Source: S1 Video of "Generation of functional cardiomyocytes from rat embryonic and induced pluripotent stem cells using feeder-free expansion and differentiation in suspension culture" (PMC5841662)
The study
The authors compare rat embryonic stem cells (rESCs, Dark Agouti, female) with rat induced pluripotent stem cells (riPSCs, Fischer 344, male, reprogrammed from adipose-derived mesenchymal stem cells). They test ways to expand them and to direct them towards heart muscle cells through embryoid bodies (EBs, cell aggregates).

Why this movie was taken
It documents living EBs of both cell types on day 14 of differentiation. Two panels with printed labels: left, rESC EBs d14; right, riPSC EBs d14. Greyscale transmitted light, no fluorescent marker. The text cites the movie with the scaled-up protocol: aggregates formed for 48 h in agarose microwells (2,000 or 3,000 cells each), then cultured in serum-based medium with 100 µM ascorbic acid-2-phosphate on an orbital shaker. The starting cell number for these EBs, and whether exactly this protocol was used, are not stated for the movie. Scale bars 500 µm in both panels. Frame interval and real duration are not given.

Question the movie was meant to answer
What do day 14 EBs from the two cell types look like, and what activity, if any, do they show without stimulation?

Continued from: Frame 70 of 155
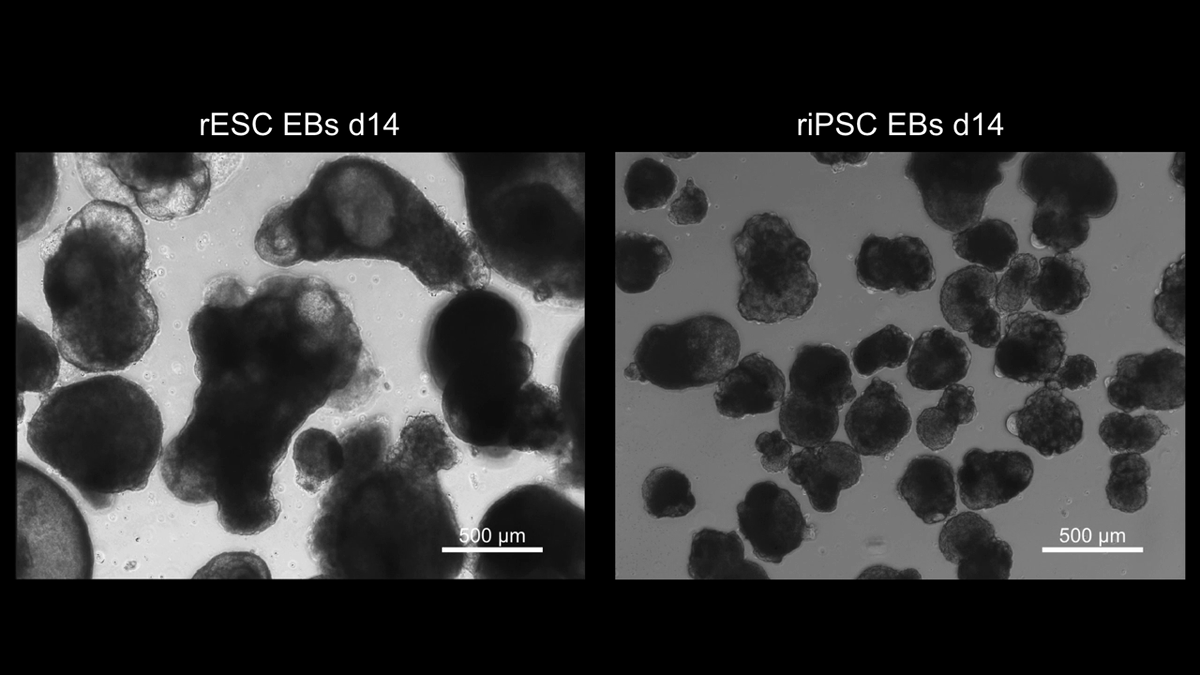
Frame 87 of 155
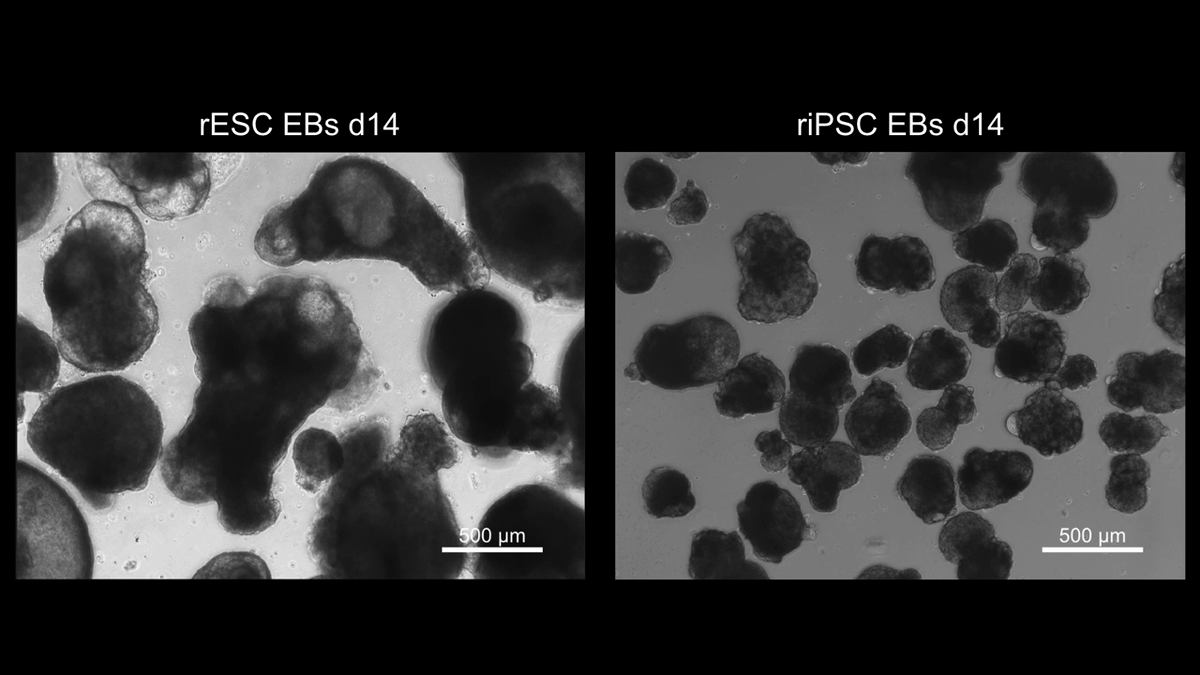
The lower and the dense, edge-cut rESC EBs contract together at frame 87, each on its own schedule. The lower EB's outgrowth is thrown about 4 µm outward, away from the main body, 29 frames after its previous beat, and the flanks and blunt lobe shift sideways. The edge-cut EB pushes the arched EB about 2 µm, 26 frames after its last thrust. Since their intervals differ, this coincidence does not require a shared signal. The waisted rESC EB gives a separate, smaller twitch of 1–2 µm at frames 74–76, 42 frames after its first.

Among the riPSC EBs, the snowman-shaped one recoils at frames 73–78 and the small budded one at frame 73. A large EB near the field edge moves about 2 µm at frames 78–83, a small EB beside a joined pair shifts almost 4 µm at frame 78, and the small isolated round EB twitches at frames 84–86, 27 frames after its last. Rhythmic pulling by several EBs of both origins, without stimulation, fits spontaneous activity of immature cardiomyocytes, though no marker confirms the cell type.

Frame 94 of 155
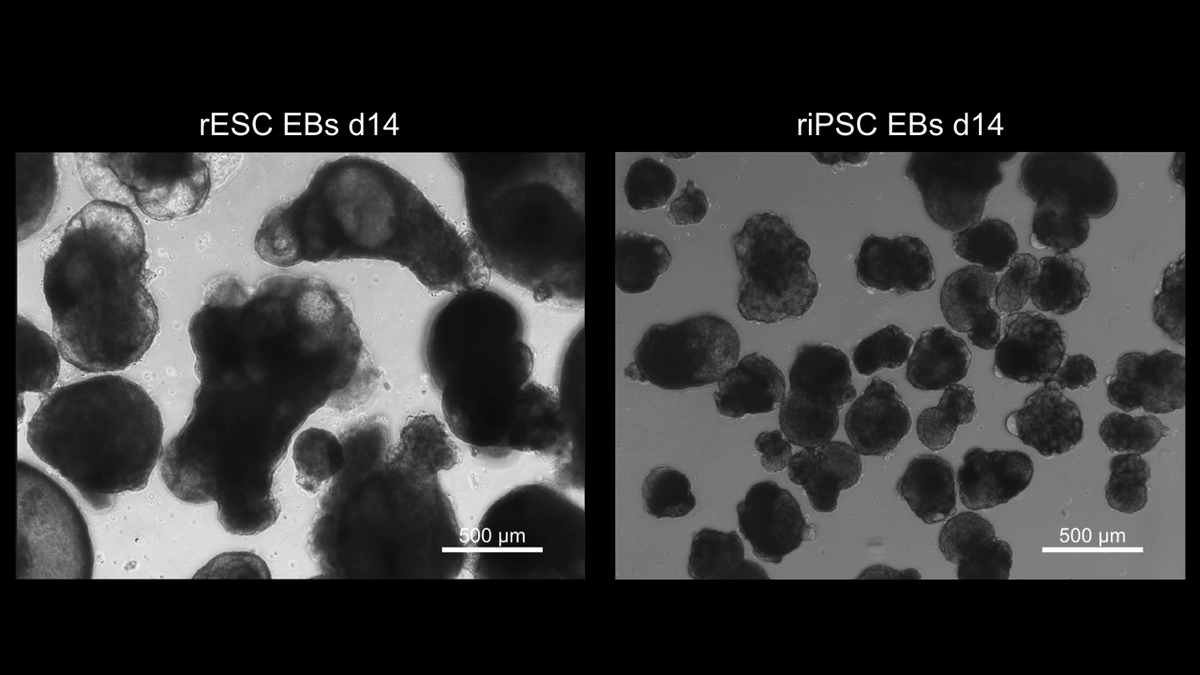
The lower rESC EB completes its pull and recoil. Its outgrowth slides back about 2 µm at frame 90 and 3 µm more at frame 94. The blunt lobe is still moving away at frame 90 and returns at frame 94, repeating the order seen in its earlier beat. A stereotyped sequence like this suggests that the contraction starts in the same place each time and strains the lobe later, by conduction or by passive drag. The dense, edge-cut EB relaxes faster here, and the arched EB is almost home at frame 90.

The large lobed rESC EB rests between beats, with its granular patch and flap in place, so its stillness reflects timing and not a lack of contractile tissue.

Among the riPSC EBs, the small isolated round one has recoiled by frame 87, while the joined pair and a neighbouring large EB move about 2 µm at frame 91. In the crowded cluster, one round EB begins to contract at frame 94. Rest and activity thus alternate in both populations; any short run of frames catches only some of the EBs active.

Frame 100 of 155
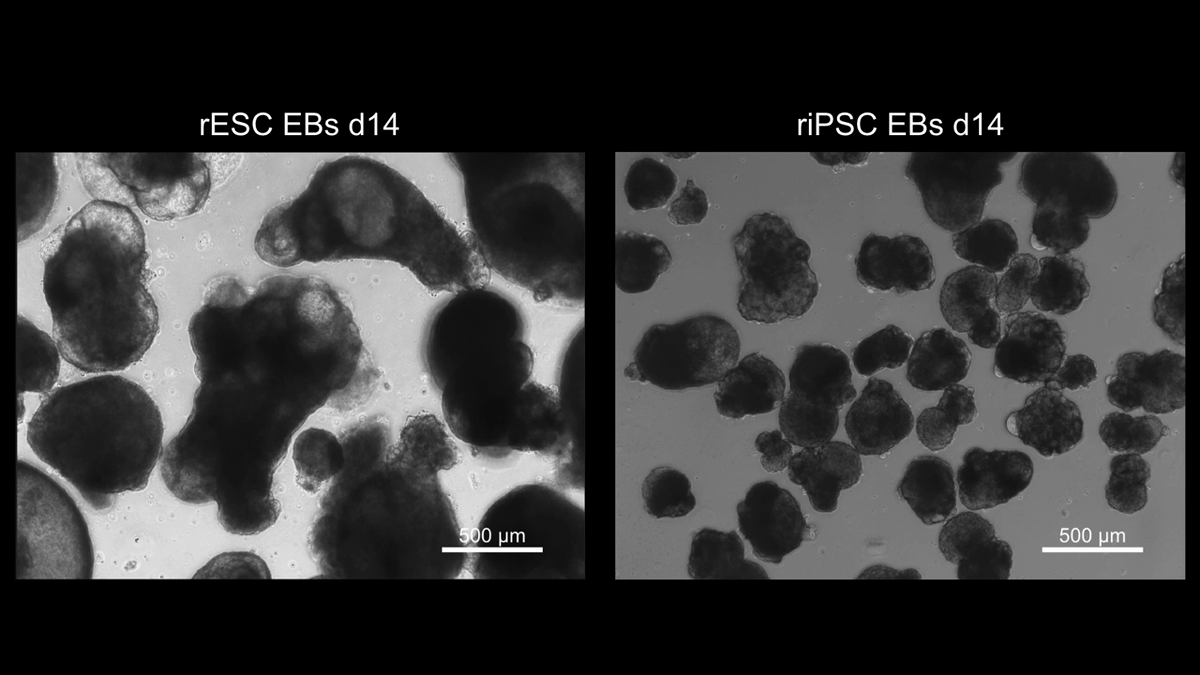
The riPSC EBs are the more active group in this interval. In the crowded middle, a round EB relaxes from a twitch at frames 94–96. At frame 97 several touching bodies then move together, one top edge shifting about 4 µm while its neighbours follow by 1–2 µm. Contact can clearly carry force here; whether excitation also crosses is unknown, though heart cells that touch can form electrical connections and beat in step (PMC8313529). The isolated dense two-lobed EB is carried about 4 µm at frames 97–100, 50 frames after its last beat, and at frame 100 the small budded EB and the oval EB with a small blister start again.

The knobbly riPSC EB keeps its clear blister and bridge still, and the kidney-shaped EB changes little, so activity is not uniform.

Among the rESC EBs, the beating sites are mostly between contractions. The lower EB's blunt lobe creeps the last micrometre or two back, a slow tail expected when soft, non-muscle tissue recoils after the muscle has released.

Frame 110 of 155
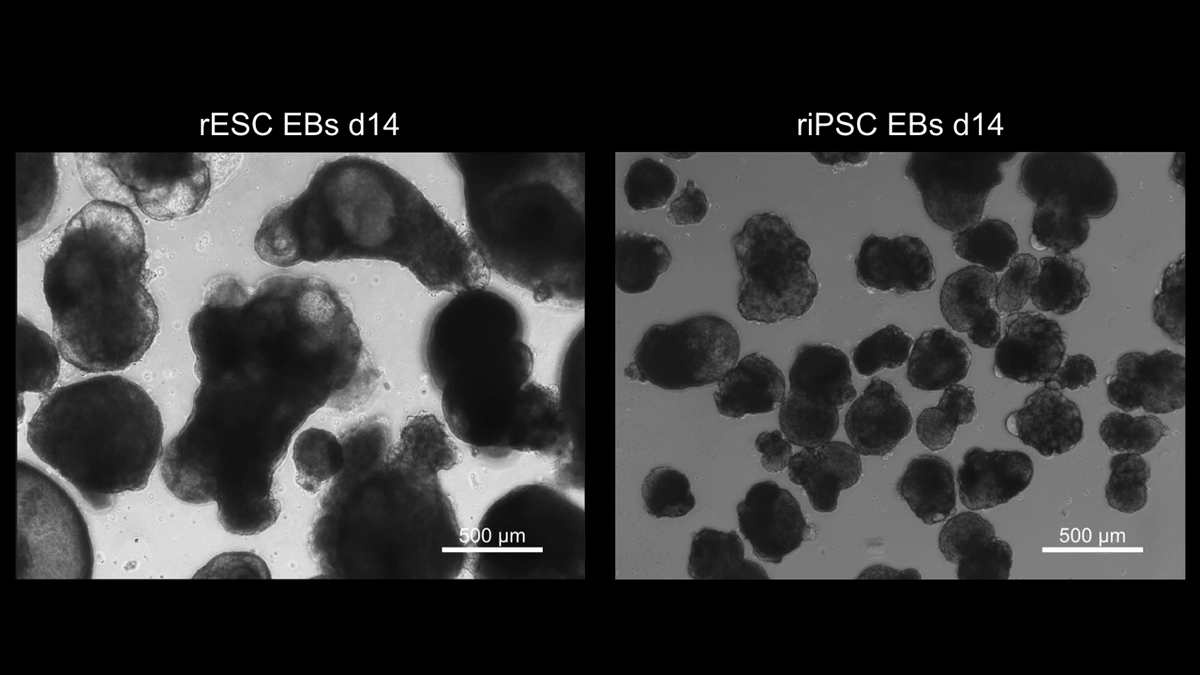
The large lobed rESC EB beats from frame 103 to frame 109, its granular patch and thin flap displaced 2–3 µm and then recoiling by frame 110. This is its third beat at a steady 39-frame spacing. As it lets go, the dense, edge-cut EB starts its next thrust, and the arched EB and its translucent, blister-like contact are pushed about 2 µm at frame 110. The contact tissue, probably loose epithelium, is therefore a mechanical bridge between EBs. The lower EB rests throughout, its last recoil complete.

The two activities neither start together nor keep a fixed delay, which argues against one pacemaker driving both bodies.

The riPSC EBs are also beating. The isolated dense two-lobed EB recoils at frame 104, when the snowman-shaped EB jumps about 4 µm, 34 frames after its last beat. The small isolated round EB and the dense one at the field edge both twitch from frame 107. Spontaneous contraction is thus present in both cell origins, although the number of cells responsible cannot be read from movement alone.

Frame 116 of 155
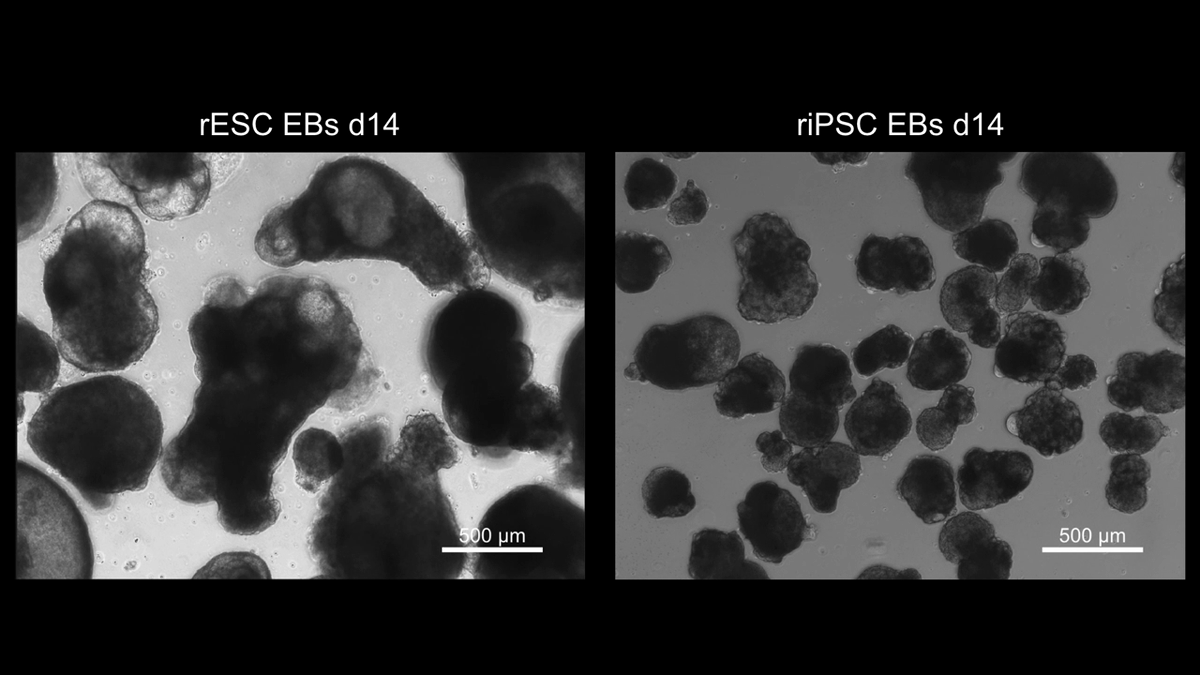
Relaxation in one rESC EB overlaps with contraction in another. The dense, edge-cut EB holds the arched EB about 2 µm out of place until frame 115 and releases it at frame 116. At that same frame the lower EB's knobbly outgrowth is thrown almost 5 µm outward, 29 frames after its previous beat. The waisted EB has given its own small twitch of 1–2 µm from frame 113 and recoils at frame 116, 39 frames after its last start. The large lobed EB and its flap are at rest.

The recurrence of each movement at one place, in one direction and at a nearly constant interval is what paced muscle would give. Rough edges or noise would not reverse in order, and still EBs in the same frames do not share the shifts.

Among the riPSC EBs, the small isolated round one recoils at frame 113, when a joined pair in the cluster and the small EB beside it are displaced 2–3 µm in opposite directions. That opposed movement suggests shortening between them, or one body pulling on the other.

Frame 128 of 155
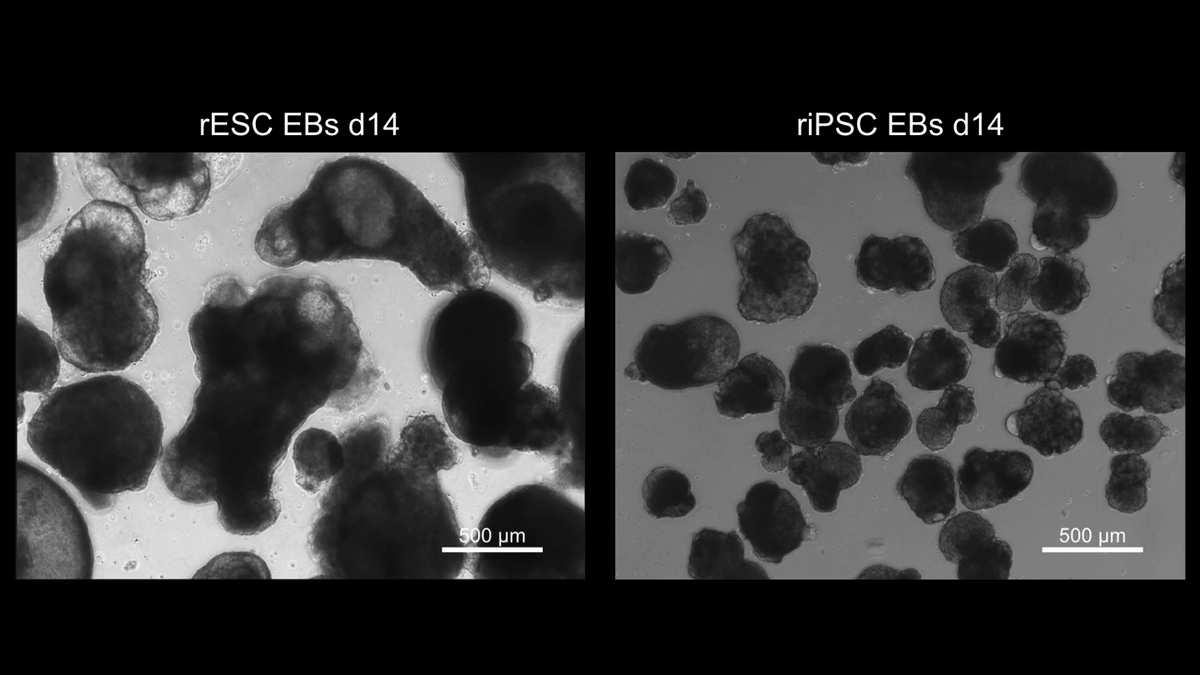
The lower rESC EB runs through one whole beat. Its outgrowth, displaced almost 5 µm outward from frame 116, returns about 2 µm at frame 120 and 3 µm more at frame 123. The blunt lobe again reaches its greatest shift only at frame 120 and recoils over frames 123–126. The same sequence has followed its earlier contractions, so the source and the route of strain through this EB are stable. The arched EB and the dense body beyond it are between beats, and the large lobed EB and its flap stay at rest.

Because the outgrowth peaks first and recoils in two steps, contraction is quicker than release, as expected when calcium must be pumped back into stores before stretched tissue can pull the muscle out to length.

The riPSC joined pair and its small neighbour settle back at frames 117–120. Elsewhere a cluster EB shifts by about 1 µm at frame 120, and the dense EB at the field edge twitches at frame 127, 20 frames after its last. Activity continues in both populations, each EB keeping its own time.

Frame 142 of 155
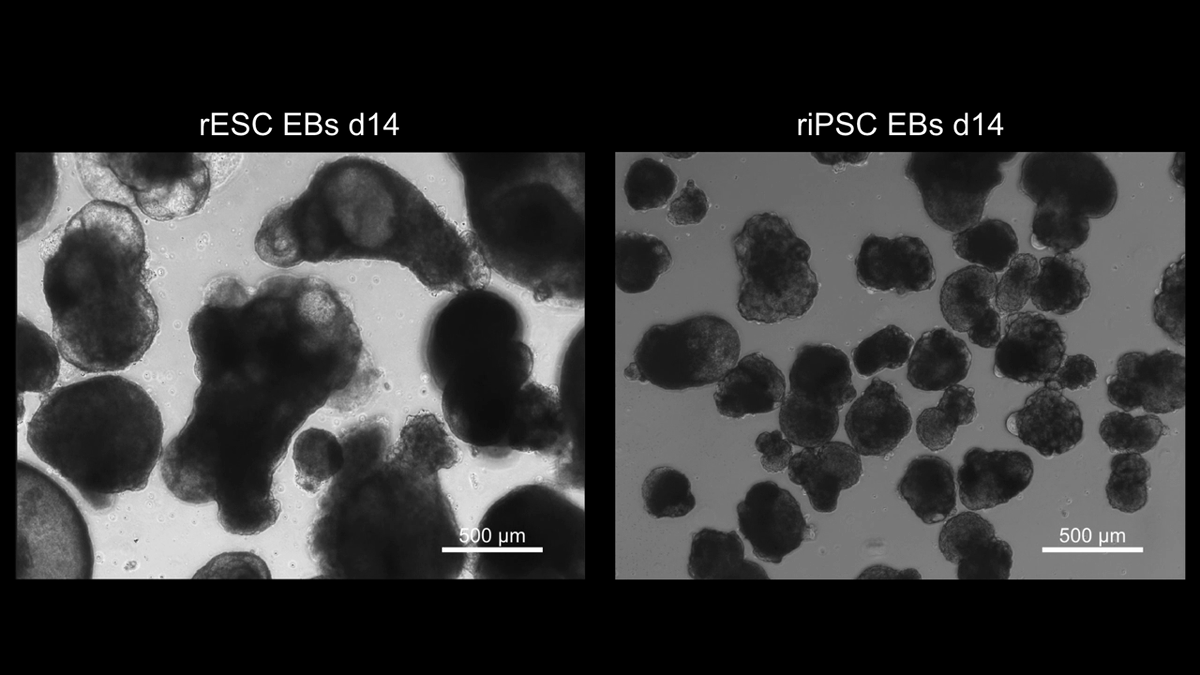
Three rESC EBs take their turns. The dense, edge-cut EB thrusts against the arched EB from frame 136 and lets it return at frame 142, 26 frames after its previous start. At frame 142 the lower EB's outgrowth jumps about 4 µm outward, 26 frames after its last beat, and the lobed EB's flap and granular patch move about 3 µm, keeping their 39-frame spacing. The two starts coincide although their intervals differ, so the match is probably chance.

The riPSC EBs beat in the same interval. The small budded EB moves at frame 130, more weakly than before, and a large EB near the field edge at frames 130–139. The small isolated round EB moves at frames 136–142 and the snowman-shaped EB at frame 140, 36 frames after its last. In the crowded cluster a round EB twitches at frames 136–139, and it and its neighbour lie several micrometres from where they began, as if repeated beats had ratcheted them along.

With regular activity in both, movement alone does not show a poorer cardiac response in the riPSC EBs.

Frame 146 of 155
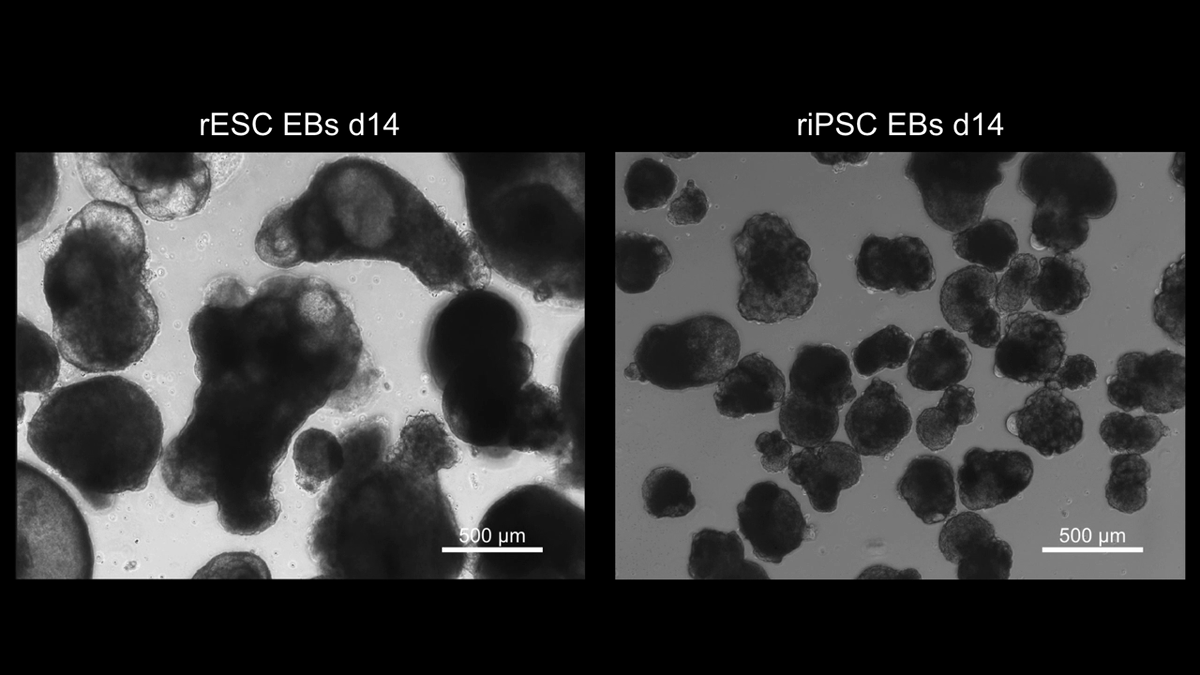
The large lobed rESC EB is held in contraction over these frames. Its flap and granular patch remain about 3–4 µm from rest from frame 142, with a further shift at frame 146. The lower EB's outgrowth and flanks are also still displaced outward, while the arched EB has just been released by the dense EB beside it. Part of the last step should be discounted: at frame 146 most rESC EBs move about 1 µm the same way, so a nudge to the dish or the medium adds to the lobed EB's own pull there.

The earlier position, reached before that nudge and matching the lobed EB's previous beats in direction, remains good evidence of muscle.

The riPSC EBs do not share the nudge. The snowman-shaped EB and the small isolated round EB recoil at frame 143, the oval EB with a small blister moves about 2 µm at the same frame, and the dense EB at the field edge twitches at frame 146, 19 frames after its last. Their pacemakers keep running independently.

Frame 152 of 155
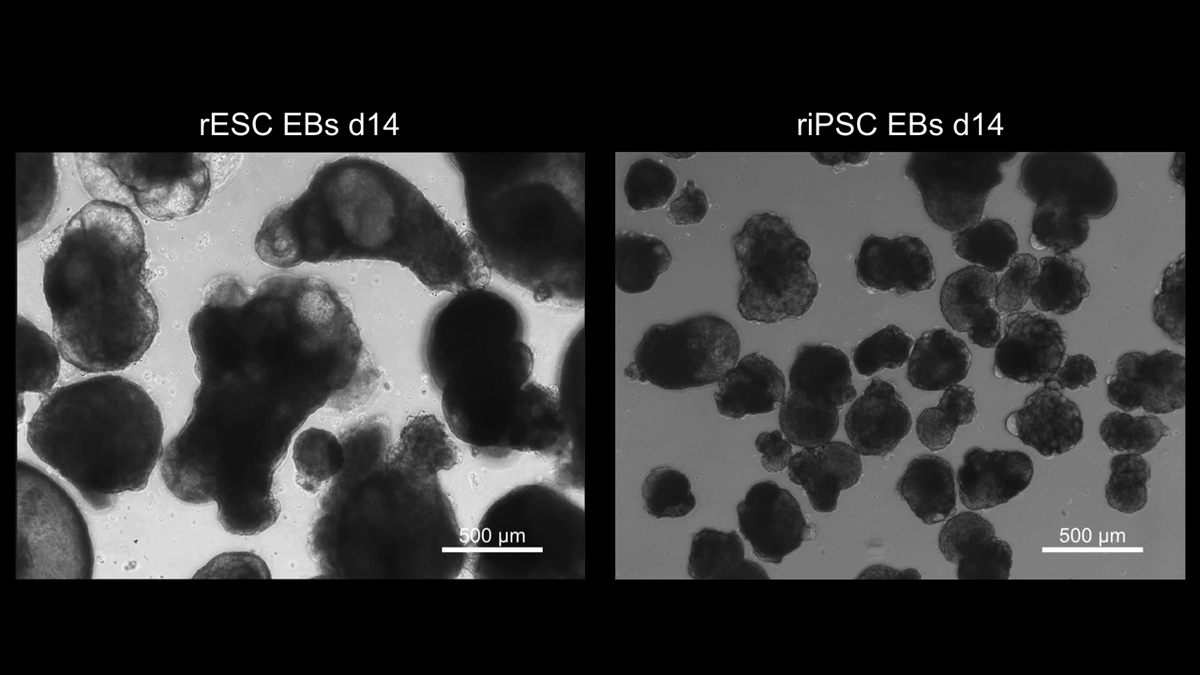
The lobed and the lower rESC EBs relax side by side. The lobed EB's flap and granular patch recoil at frames 149 and 152. The lower EB's outgrowth slides back toward the main body in the same two steps, with its blunt lobe still completing its return. The common shift of the rESC field also reverses at frame 149, so only the part of each recoil beyond about 1 µm belongs to the muscle. The arched EB rests.

The scale of these movements helps to interpret them. Shifts of 3–5 µm on bodies several hundred micrometres to more than a millimetre long are under about 1%, far below the shortening of a free cardiomyocyte. A small or thinly spread population of contractile cells, working against thick non-muscle tissue, would explain this, as would a patch much of whose shortening lies out of the image plane.

Among the riPSC EBs, the dense one at the field edge recoils by about frame 149, and the oval one with a small blister is nearly back. Both origins thus end this stretch mostly at rest after beating.

